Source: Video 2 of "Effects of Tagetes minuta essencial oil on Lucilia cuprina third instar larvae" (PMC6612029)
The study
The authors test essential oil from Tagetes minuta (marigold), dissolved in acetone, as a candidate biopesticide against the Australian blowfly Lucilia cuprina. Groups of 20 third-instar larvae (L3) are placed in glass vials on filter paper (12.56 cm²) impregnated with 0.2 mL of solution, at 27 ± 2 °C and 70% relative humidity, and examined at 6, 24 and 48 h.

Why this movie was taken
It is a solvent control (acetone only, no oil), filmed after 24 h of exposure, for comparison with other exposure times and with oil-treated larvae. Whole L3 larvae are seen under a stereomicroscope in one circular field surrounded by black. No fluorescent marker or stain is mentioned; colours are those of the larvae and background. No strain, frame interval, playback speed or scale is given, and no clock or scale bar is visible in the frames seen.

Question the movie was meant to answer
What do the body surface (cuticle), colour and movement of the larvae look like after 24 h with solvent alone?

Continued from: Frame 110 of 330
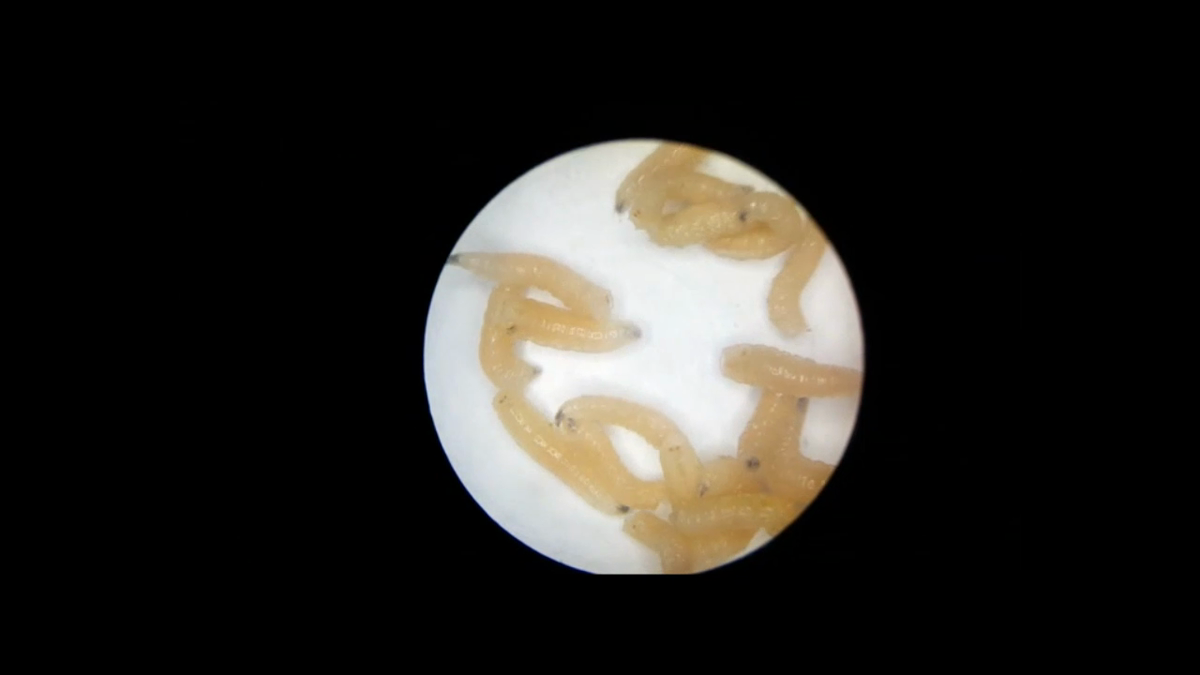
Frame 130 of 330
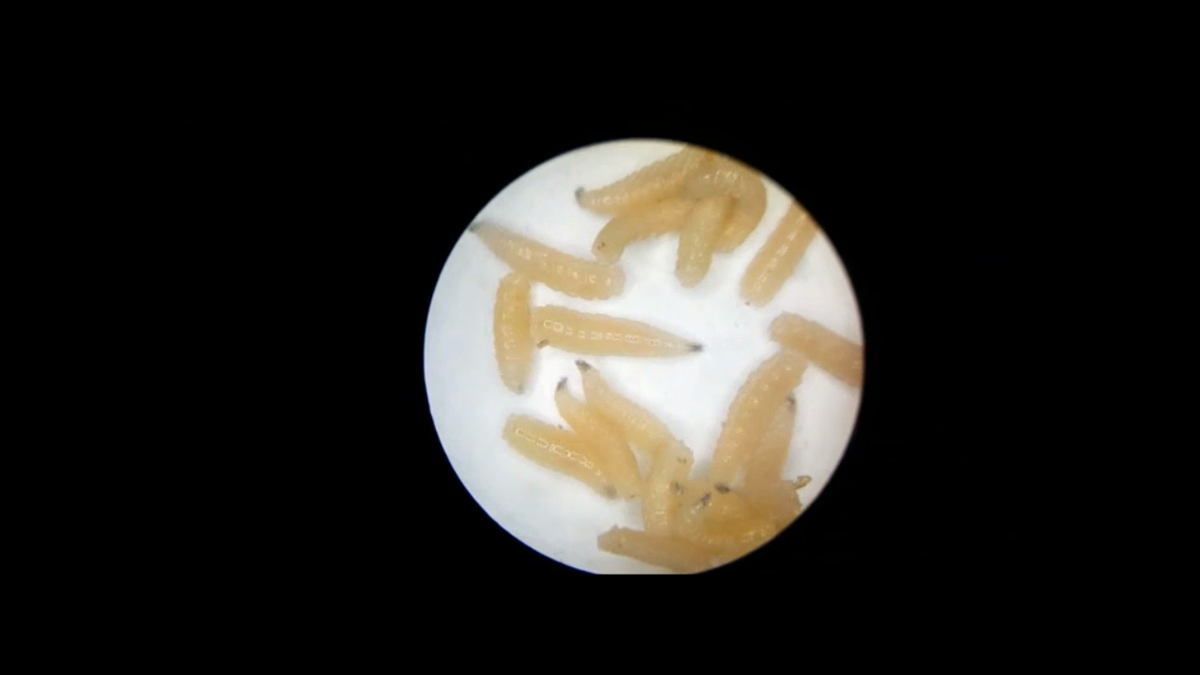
The larvae pair front-end withdrawal and sweeping with forward travel, so the cycle of shortening and re-extension is still intact after 24 h with acetone. The upper-left maggot runs it most plainly: its pointed head curls, draws back into a blunt, swollen front with the mouthparts showing dark, then stretches out again to a fine tip. Head retractors and longitudinal muscles probably pull the segments in, and haemolymph pressed forward re-extends them.

Beside it, a neighbour moves its front outward and its paired rear spiracles follow, clear of the curled larva, so the whole animal advances. The curled larva extends, then unbends and points away.

In the right-hand group, a maggot swings its mouthparts from one side of an oppositely oriented neighbour to the other, then reaches into the lower clump. The central pair close their loop side by side, then their heads separate, confirming free contact. The late movements look sudden because some frames repeat, not because the larvae speed up. The cuticles remain pale.

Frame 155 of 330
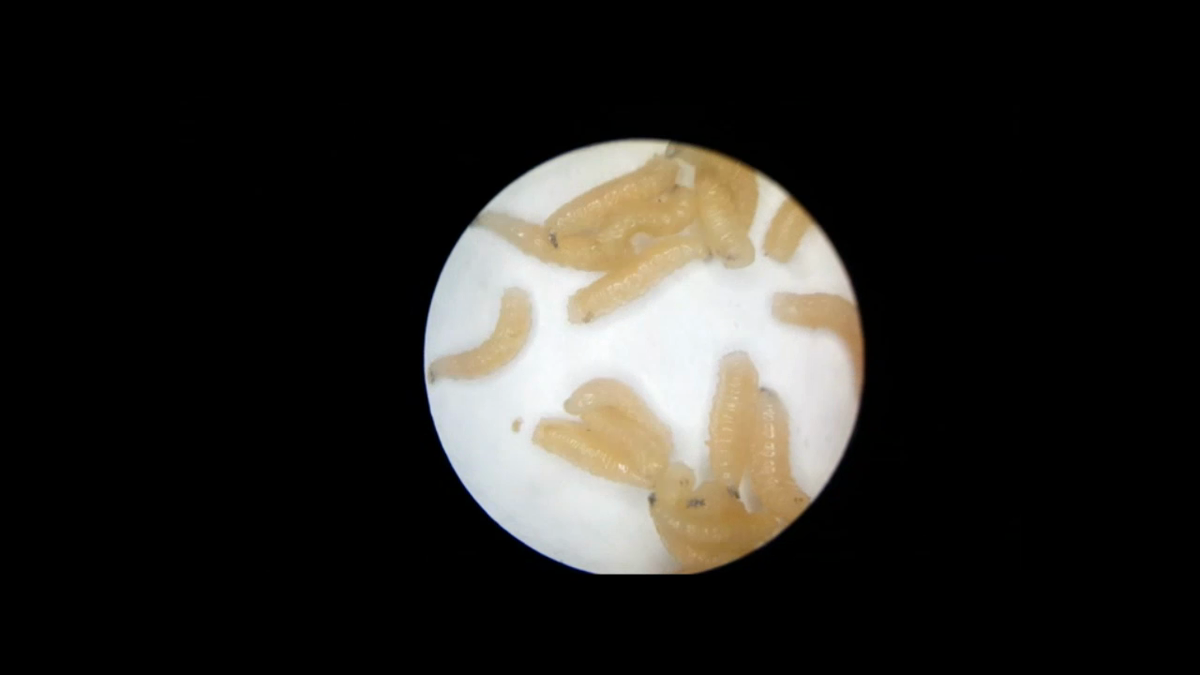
The larvae still complete crawling strokes and bring the rear along, so the coupling of front and rear segments survives 24 h with acetone. The central maggot shows it best: its pointed head blunts as the mouthparts draw under the translucent cuticle, swings toward the upper group, then re-extends until it touches a hanging neighbour. Its rear advances at about the same time, and the body then bows while the tip stays near the contact. Longitudinal muscles probably gather the rear while haemolymph refills the front; hook grip cannot be seen.

The left maggot reaches away with a dark tip, then curves and partly pulls back. The upper-left maggot again blunts and restretches its head, while a neighbour lays its mouthparts across it; feeding cannot be inferred. In the lower-left group, one rear swings free of the clump, then folds back beside its companions.

A second lower-left larva rolls its rear, and a brown lump appears at the tip around frame 148; the rear then draws away and leaves it on the paper. It is probably voided gut waste, or debris shed from the cuticle. The brown projection on the central rear is probably similar material, so not every rear spot is a spiracle. The cuticles remain pale.

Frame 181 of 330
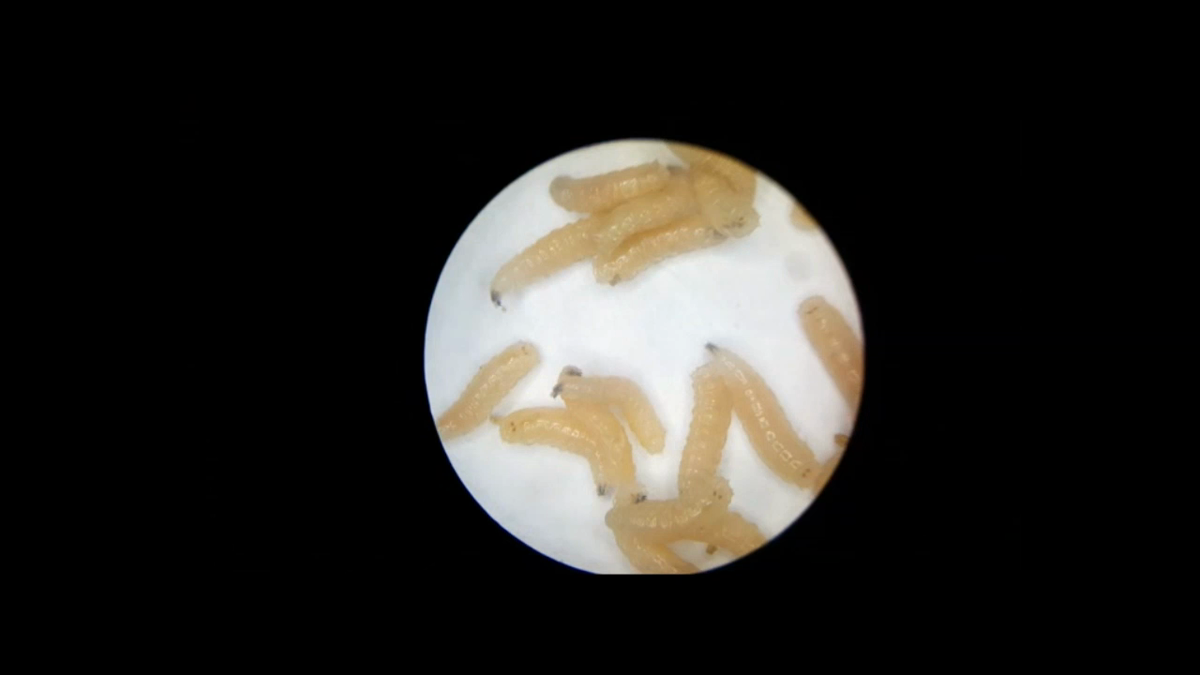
The larvae continue to search and crawl, and some draw their rears in behind their heads, so gathering still works after 24 h with acetone. The central maggot keeps its head among the upper group while its rear moves toward it and the body shortens; longitudinal muscles probably pull up the rear. The brown projection travels with that rear, supporting attached waste or debris.

The left maggot blunts and curls its head, then straightens until its front leaves view. A neighbour's front then reaches it near the rear and draws back, but the touched body barely shifts. Light contact therefore need not trigger escape, which weakens touch as the explanation for earlier moves. The toucher ends with its mouthparts close to another larva's.

The upper-left maggot stretches outward, then swings its hooks round. Another withdraws its head, leaving the mouthpart skeleton as a shadow under translucent cuticle. In the right-hand pair, one front reaches outward, then sweeps back across its neighbour's rear. The cuticles remain pale and flexible.

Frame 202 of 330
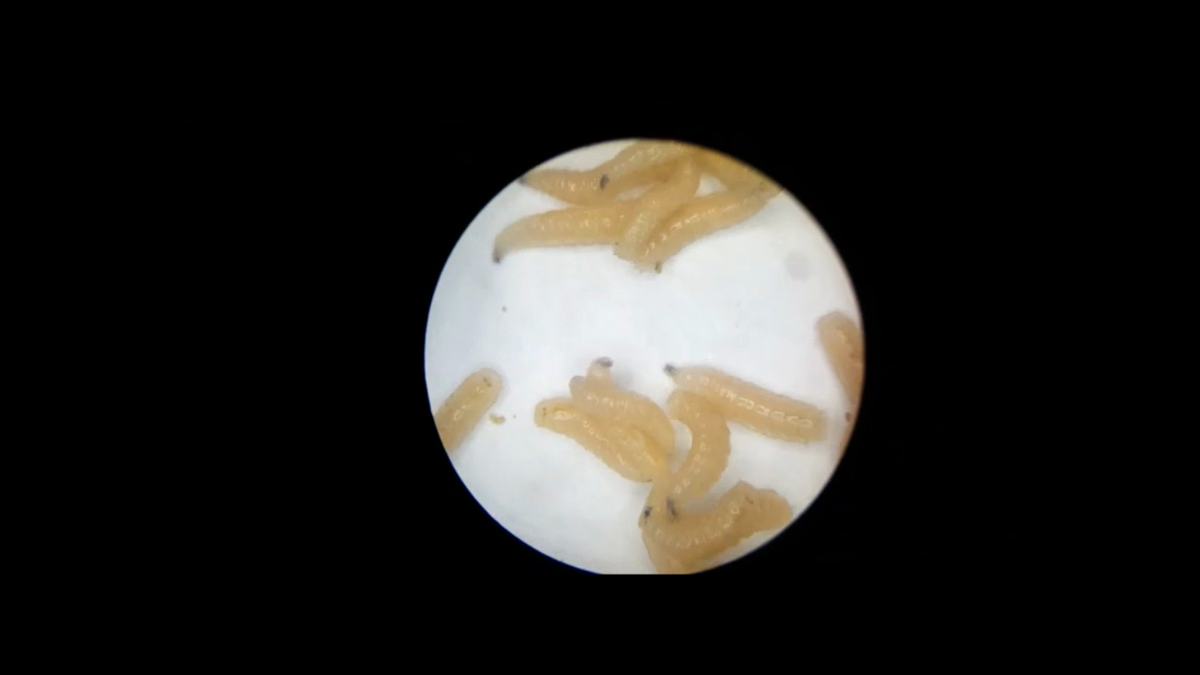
The larvae are cycling their heads in and out on independent schedules, so head retraction remains reversible after 24 h with acetone. The right-hand maggot shows a full cycle: its pointed front blunts as the mouthparts sink from view, stays rounded, then stretches out to a dark tip. Head retractors probably pull the segments in, and pressurised haemolymph refills them when they relax. The upper-left maggot does the same, and its neighbour with the shadowed head also re-extends.

The lower-left pair reach outward side by side; one then blunts while the other keeps its mouthparts out. Beneath them, another larva advances, its rear moving away from a brown fragment left on the paper. Loose waste or debris is therefore present, supporting that reading of the brown projections.

In the lower clump, the crosswise larva re-extends its head and shifts, exposing the mouthparts of the maggot beneath. The cuticles show no spreading darkening.

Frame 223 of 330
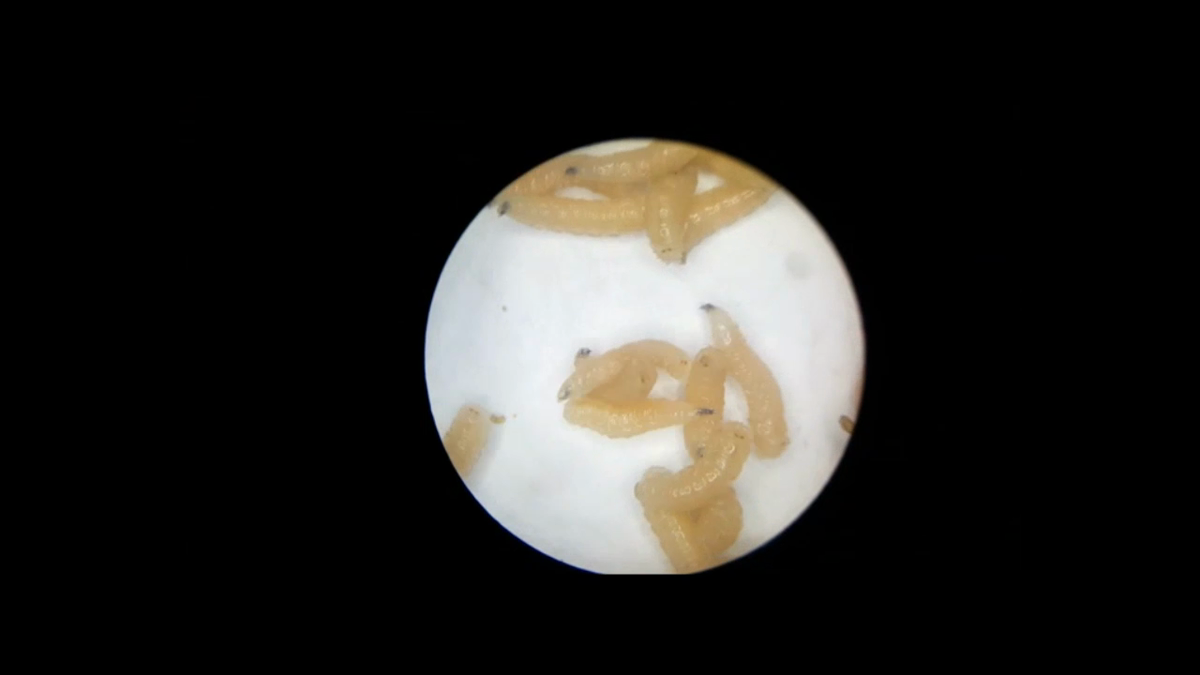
The larvae now show backward displacement as well as head search and forward crawling, so the repertoire after 24 h with acetone may include reverse movement. In the centre, the upright maggot's rear moves away from the lower clump and its mouthparts follow, ending well clear of the head they had lain beside. In fly larvae, head touch can trigger backing, but being pushed or pulled by neighbours would look similar.

Beside it, the yellowish larva blunts its front, re-extends downward to a fine tip, then swings across the upright maggot, probably as head retractors relax and haemolymph refills the narrow segments. The right-hand maggot likewise blunts, redirects and stretches its head, its rear drawing inward. The left maggot's rear advances toward its unseen front, leaving the waste fragment in place.

The lower-left group opens out so that its three animals can be told apart: the pair, each with its own head, and the yellowish larva that had lain beneath them with its head hidden. The cuticles remain pale and flexible.

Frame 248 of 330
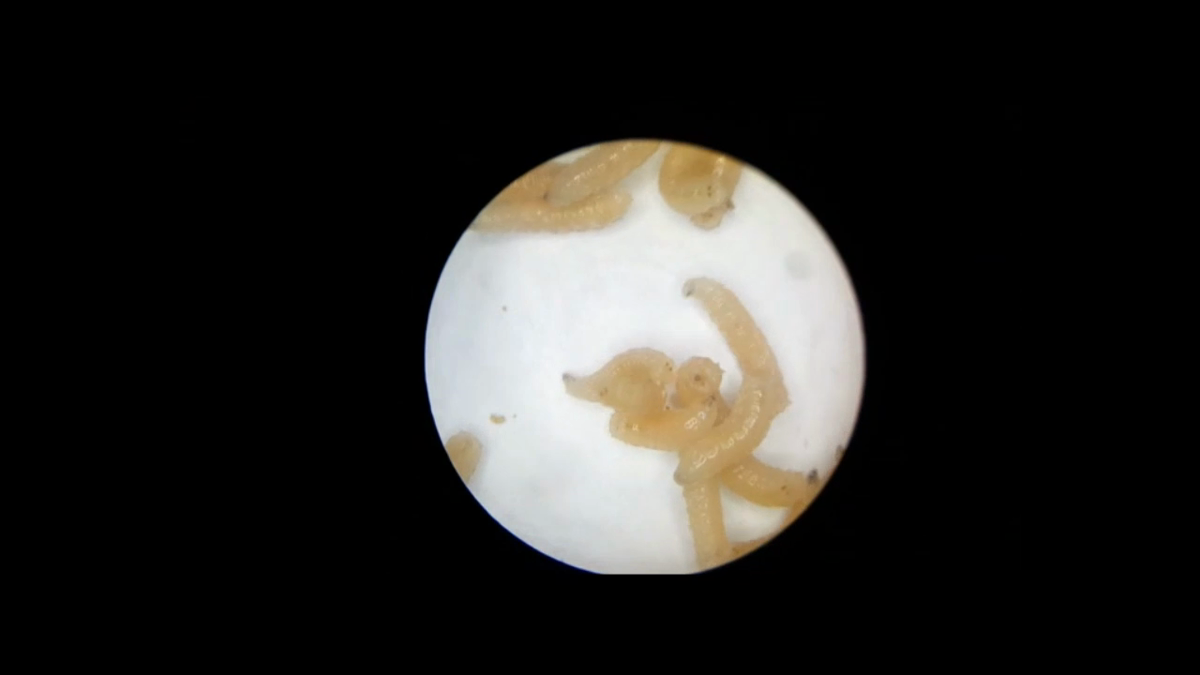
The larvae still gather their segments and redirect their heads, so the body wall's contraction waves are intact after 24 h with acetone. In the centre, the upright maggot's mouthparts stay almost still, until neighbours cover them, while its rear draws toward them, leaving it short and its blunt rear facing up with a rim of papillae. Longitudinal muscles probably shorten the rear segments, as in a forward stroke; whatever caused its earlier backward shift, it is not continuing.

The crosswise larva thrusts out a slender, dark-tipped head, then blunts it. The right-hand maggot stretches its front, bends it onto the central group, then swings it away, probably by switching contraction between its two sides. Beneath them, a folded larva straightens and its paired spiracles move outward, by backing or unbending, even as a newcomer's mouthparts appear nearby.

In the upper group, one larva curls into a ring. The cuticles remain pale and flexible.

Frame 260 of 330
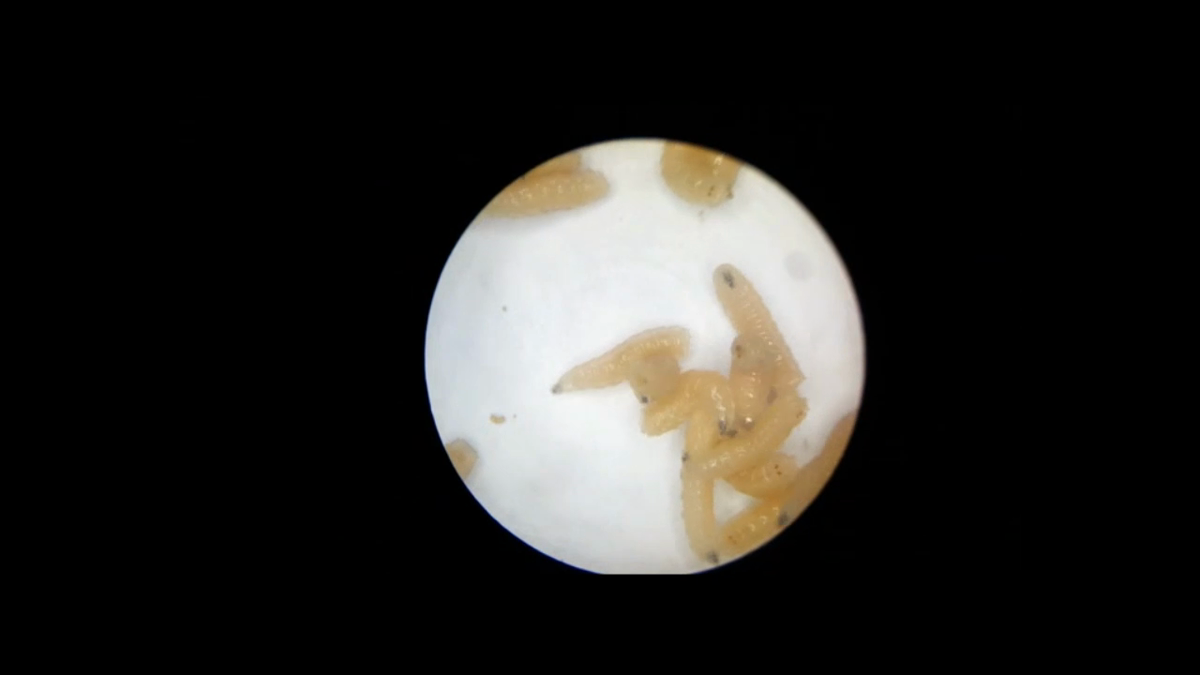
The larvae still alternate stretching and drawing in their fronts, so head extension and retraction remain reversible after 24 h with acetone. The right-hand maggot uncurls its hooked front, thrusts it to a fine point, then rounds off as its mouthparts sink beneath the translucent cuticle. Circular and transverse muscles probably squeeze haemolymph forward to extend it, before head retractors pull it back. A notch opens behind it, showing that the long arch was two larvae lying rear to rear, each with its own head.

In the centre, the yellowish larva bends its front down until its mouthparts lie beside another set; feeding cannot be inferred. The short maggot tilts its rear, hiding the rim of papillae. The coiled neighbour hooks its front, then straightens outward, probably by relaxing muscles inside the bend. At the lower right the newcomer sweeps its head along the edge, while the lowest larva's mouthparts draw into view. Debris stays put, so these are body movements. The cuticles remain pale and flexible.

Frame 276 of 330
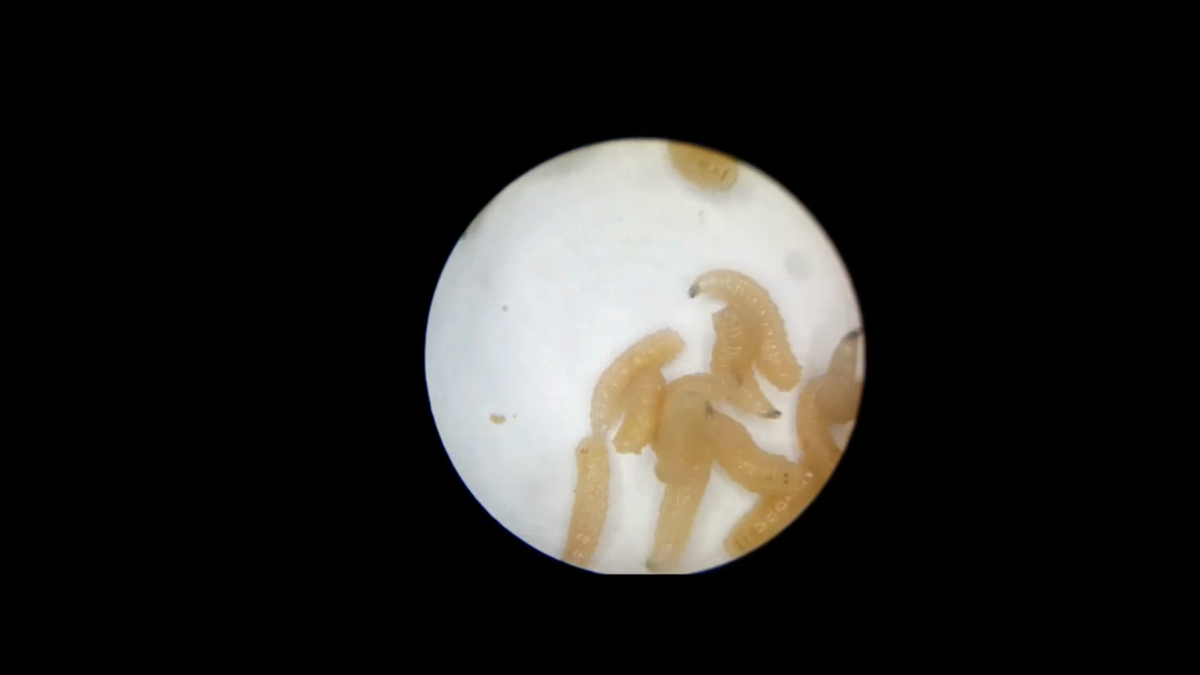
The larvae are still bending and extending segment by segment after 24 h with acetone, so muscles on the two sides of the body still work independently. The right-hand maggot reverses its head withdrawal, stretches to a fine dark tip, then hooks its front over. Haemolymph probably refills the narrow segments before longitudinal muscles shorten along the inner side. The yellowish larva lifts its mouthparts away from the neighbouring set and straightens alongside it.

The left maggot, of which only the rear had stayed in view, probably is the animal that swings its whole body inward over about six frames, ending with its paired spiracles toward the central group and dark mouthparts away from it. The left-facing central maggot swings its head onto that blunt rear and keeps it there, yet the touched larva does not crawl clear, so touch alone need not trigger escape.

The folded larva's front now reaches the centre while its spiracles barely move, so it mainly unfolded. The crosswise larva heaves its rear up and over the central bodies within about two frames, blurring as it rises out of focus, and comes down folded on itself. The body wall can therefore lift the rear as well as push it along. The visible cuticles remain pale and flexible.

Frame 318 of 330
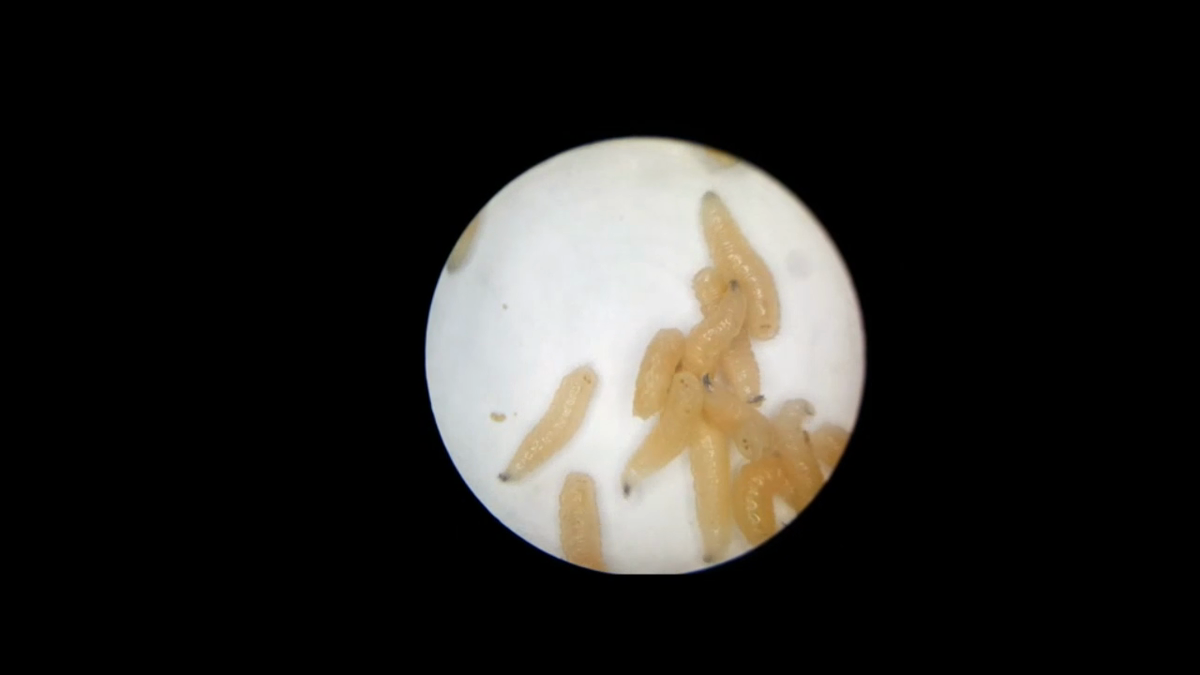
The larvae are now carrying whole bodies away from the clump, so head extension and rear-end gathering still link into net travel after 24 h with acetone. The left-facing central maggot first probes the left maggot's rear, then swings its front outward, stretches, and brings its paired spiracles along until it lies isolated. Longitudinal muscles probably shorten the body behind an anchored head, though hook grip is not visible. The right-hand maggot straightens from its hooked posture and its rear also advances.

In the centre, the refolded crosswise larva keeps its spiracles nearly fixed while its head touches the left maggot's rear, blunts as its mouthparts sink, then re-extends to a dark tip: another reversible retraction. The left maggot's rear holds its place through about ten frames of probing, then shifts about a body width away between frames 286 and 288. A delayed response to touch and spontaneous crawling both fit. Another central front swings up and comes to lie across the upper pair.

The cuticles remain pale and flexible, without spreading darkening.

